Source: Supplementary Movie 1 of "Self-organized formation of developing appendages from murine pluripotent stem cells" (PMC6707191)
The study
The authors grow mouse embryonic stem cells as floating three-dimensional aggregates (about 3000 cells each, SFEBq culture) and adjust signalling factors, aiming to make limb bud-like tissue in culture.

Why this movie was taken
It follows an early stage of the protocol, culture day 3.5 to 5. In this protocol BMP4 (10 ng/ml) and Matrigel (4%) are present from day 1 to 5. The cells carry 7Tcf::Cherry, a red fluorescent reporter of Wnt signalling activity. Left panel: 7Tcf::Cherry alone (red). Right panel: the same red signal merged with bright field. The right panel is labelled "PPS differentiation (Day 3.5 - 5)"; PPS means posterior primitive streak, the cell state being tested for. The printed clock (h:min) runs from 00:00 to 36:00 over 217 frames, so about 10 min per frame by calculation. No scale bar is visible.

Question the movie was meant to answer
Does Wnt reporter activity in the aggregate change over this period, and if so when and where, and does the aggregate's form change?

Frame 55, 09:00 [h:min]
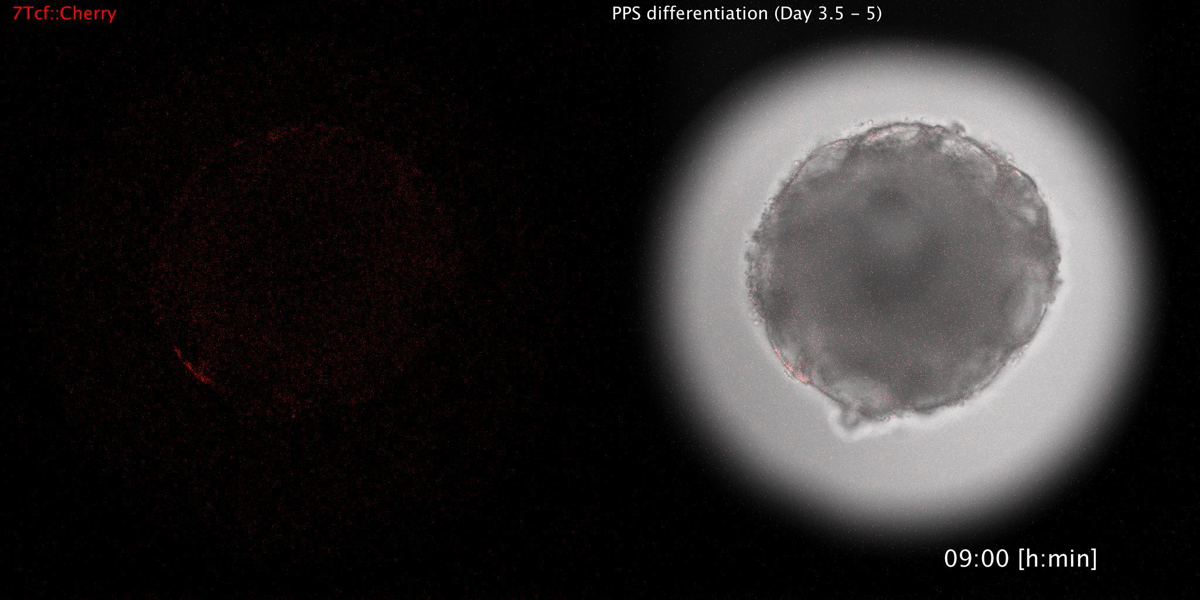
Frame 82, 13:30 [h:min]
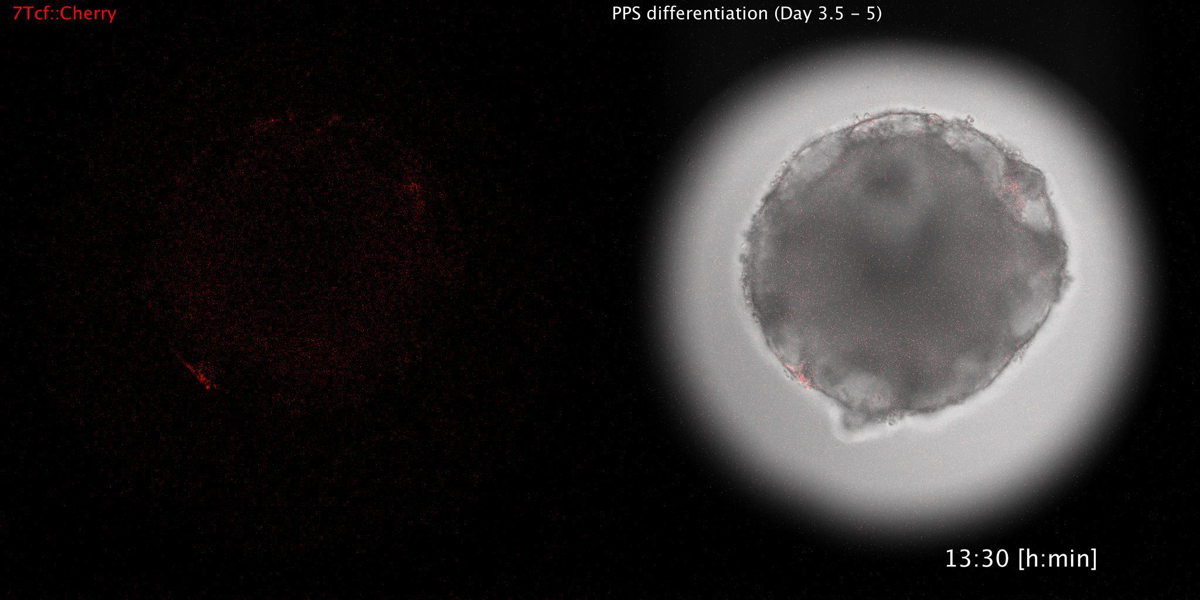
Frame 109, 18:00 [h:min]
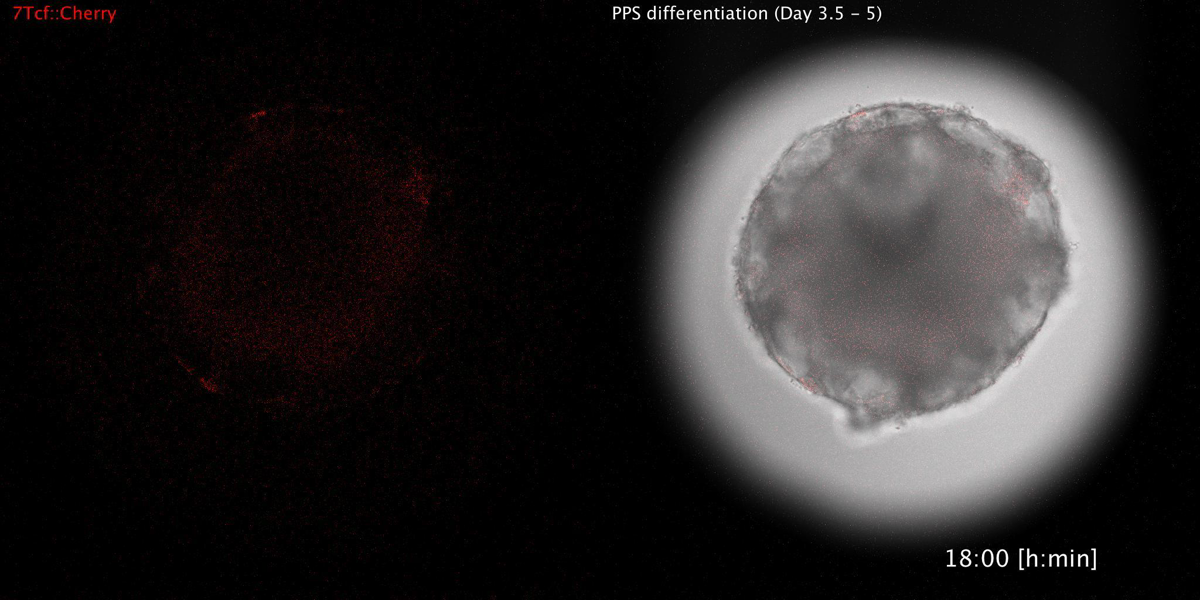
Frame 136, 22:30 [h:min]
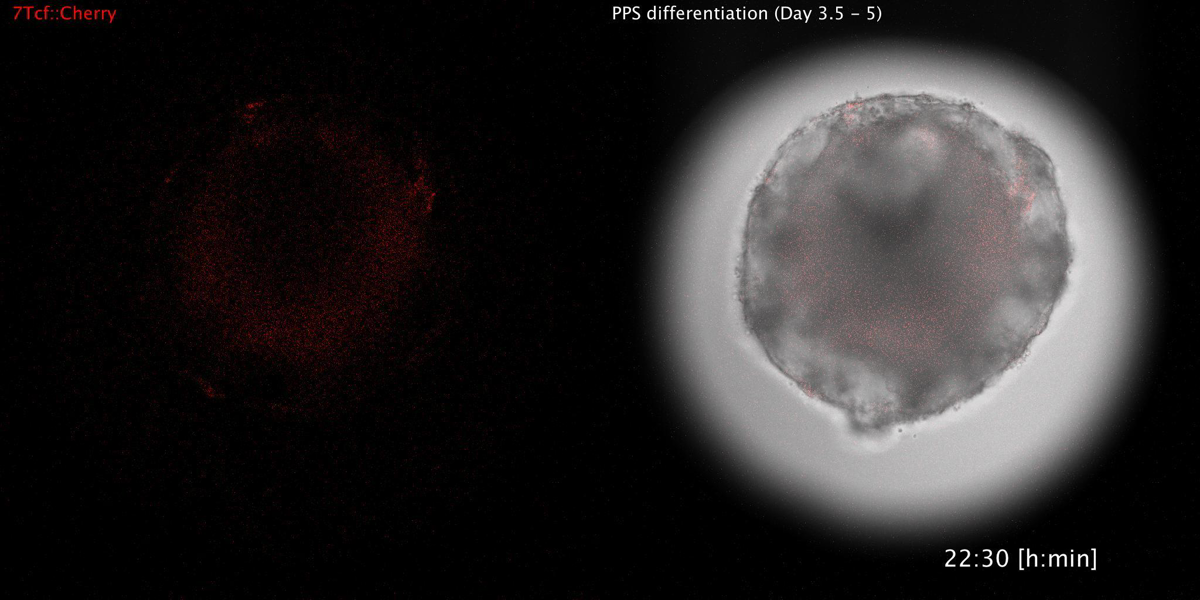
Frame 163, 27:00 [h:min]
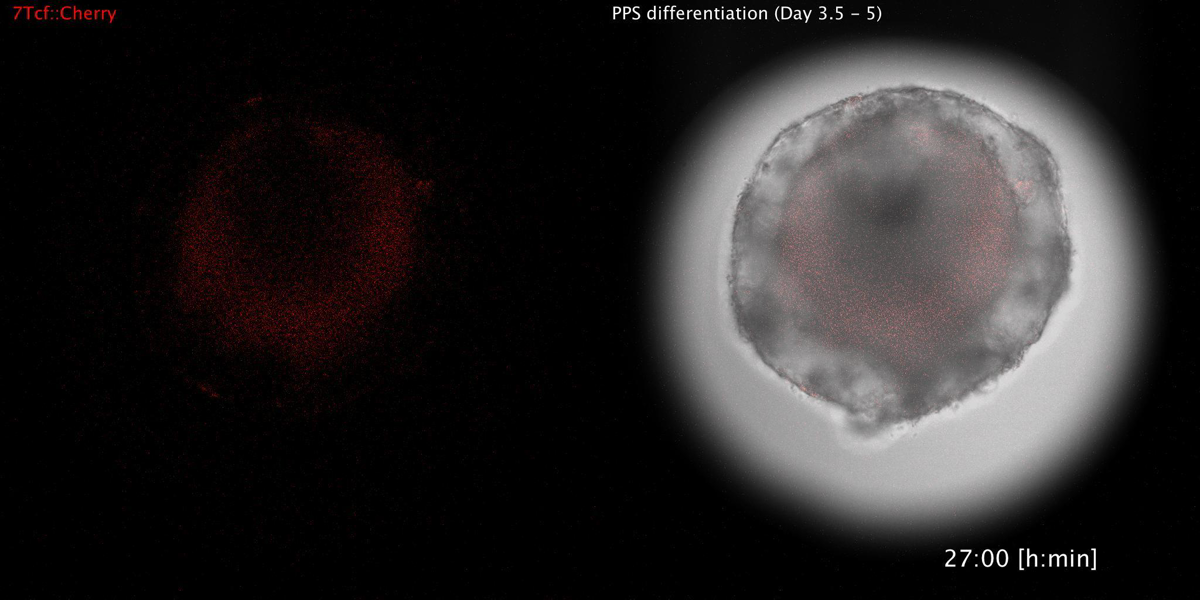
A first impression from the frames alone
An internal structural asymmetry marks the future low-Wnt pole before the core's Wnt response is clear. Seen: by about 05:00 to 06:10 a dark spot with a paler surround is forming inside the tissue on the side away from the bud, and it is plain by 09:00 to 13:30. The core's Cherry is barely detectable then and becomes a plain crescent only later. The reporter-low open end of the cup ends up on this same side. Established: Cherry lags signalling, so signalling asymmetry could be as early as the structure. Inference: the Wnt pattern may be read from an earlier tissue difference, such as a cavity, a cluster of dying cells or a different cell group, rather than arising only from a ligand-inhibitor system in uniform tissue. If this recurs, bright field alone could predict the Wnt-negative pole. The alternative is that this structure sits above or below the plane and merely blocks fluorescence.

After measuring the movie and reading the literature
Dark core drifts to the Wnt-low side
In the one stem-cell aggregate filmed, the dark core seen at the Wnt-low end on day 5 did not mark that end in advance: it began on the future Wnt-high side and crossed the centre while the Wnt reporter asymmetry was already growing.

The question is whether an internal structure visible in bright field marks the future Wnt-low pole before the Wnt reporter polarises. Two tests the claim needs, angles across many aggregates and staining of the structure, cannot be run: only one aggregate was filmed with the reporter.

The structures are real. Core texture repeats almost perfectly between independent frame halves, and a small dark spot lies away from the bud at 0.7 h and is plain by about 5 h, as the first reader saw. The reading built on it is not supported.

First, the late dark spot is not the early one. The small spot moves to the core edge and is lost. The darkest object starts at 0.37 of the radius on the future Cherry-high side, passes the centre near 16.7 h, and ends at 0.49 of the radius on the Cherry-low side (kymograph). The pale patch is nearly central at first. Only 2 of 6 early dark spots lie near the later low pole.

Second, the structure does not clearly come first. By 4.7 h the Cherry dipole is 0.15 +/- 0.01, as a deficit at the top (7.65 against 8.7-9.0 elsewhere), and it rises to 0.52. At 0.7 h the difference is very small, while the spot is visible, which counts for the first reader. Cherry lags signalling (established), and display mapping changes, so the order of events stays open.

Third, the centre moves. Central patches shift toward the low pole by a median 10 pixels per 20 frames (35 of 44 by at least 6), flanks by 2 (19 of 72). Only 6 of 72 flank patches move back, and the right flank moves with the centre in some intervals. True tissue flow is therefore possible but a core rolling inside its membrane is not excluded.

That the structure merely hides fluorescence is unlikely as the whole cause: at frame 113 Cherry differs three-fold at equal transmission, and sections show polarised Cherry.

The paper shows the end state without discussing the structure: dark areas away from the red side in 2 of 2 uninhibited membrane-on aggregates, and holes at day 3, before visible Cherry. These holes keep a structural cue possible. That the dark mass is the undifferentiated or endodermal tissue of the Cherry-negative region is inference.

The nearest known result is the flow of E-cadherin islands in polarising gastruloids (PMC9033300). What may be new is a dark core crossing to the Wnt-low side, in one aggregate. Light-sheet tracking of many aggregates, with and without early Wnt inhibition, would settle it.

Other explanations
(a) Early structure cues or predicts the low-Wnt pole (first reader): about 0.15. For: the small spot at 108 deg lies about 160-170 deg from the Cherry direction; it and the pale patch are visible at 0.7 h, when the Cherry difference is very small (7.31 v 7.80); Supp. Fig. 2a shows holes at day 3 without visible Cherry, and at day 4 a hole off the Cherry rim. Against: 6 candidate spots, only 2 near the later low pole; pale patch nearly central; the dominant dark object on the opposite side.
(b) Optical masking as sole cause of the low-Wnt cap: about 0.1. Against: 3-fold Cherry difference at equal transmission at frame 113; polarised Cherry in sections. For: late correlation of red with bright field is 0.4 and the top is then darker (80 v 94). Depth-dependent loss above or below the plane is not tested.
(c) The inner core rolls or tilts inside the membrane: about 0.3. For: central movement with little return flow, right flank also moving, core shifting in the balloon. Against: the dark mass moves about 130 px, the Cherry lower edge about 50, and the Cherry direction stays near -90 deg.
(d) Identity (dense cells, dying cells or cavity): cannot be told from bright field; compatible with each of the above.

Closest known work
NEAREST, PMC9033300 (opened, passages): in mouse gastruloids E-cadherin islands, Oct4-positive and later Sox17/FoxA2-positive, flow toward a pole, with backward flow at the periphery. Same: internal axial movement during polarisation. Differs: Chi pulse, no BMP4/Matrigel balloon; the core goes to the tip within the T pole, not to a reporter-low pole; they show return flow, which this movie does not. Left as new: a dark structure crossing from the Wnt-high to the Wnt-low side in 1 BMP4/Matrigel aggregate.
PMC6707191 (source, opened): same movie; reports the polarised reporter, not the moving structure.
PMC11607688 (opened, passages): T polarises before the Wnt agonist pulse; no bright-field precursor.
PMC4987683 (opened, passages): Brachyury-GFP spreads from a locus in embryoid bodies and recedes to it; Oct4 localises to one region.
PMC4302915 (opened, passages): mESC aggregates polarise Bra and Sox17.
PMC5702072, PMC12621816: search openings only.

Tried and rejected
Late dark spot = early dark spot: rejected. Masking as sole cause: disfavoured by matched transmission. Stage drift and simple in-plane rotation: rejected, bud patch within 4 px. Counter-current return flow: looked for and not found, 6 of 72 flank patches, so the flow claim was lowered. Uneven red field as the source of the early dipole: background is higher at the top, wrong sign. Panel misregistration: offset 0,0. Repeated or spliced frames: frame difference 2.1-3.2, no zeros or jumps. Bright-field dipole as predictor: starts at 70 deg, fades to zero by frame 145-153, and the halo ratio is uneven, so not used. Movie 2 as replication: no reporter.

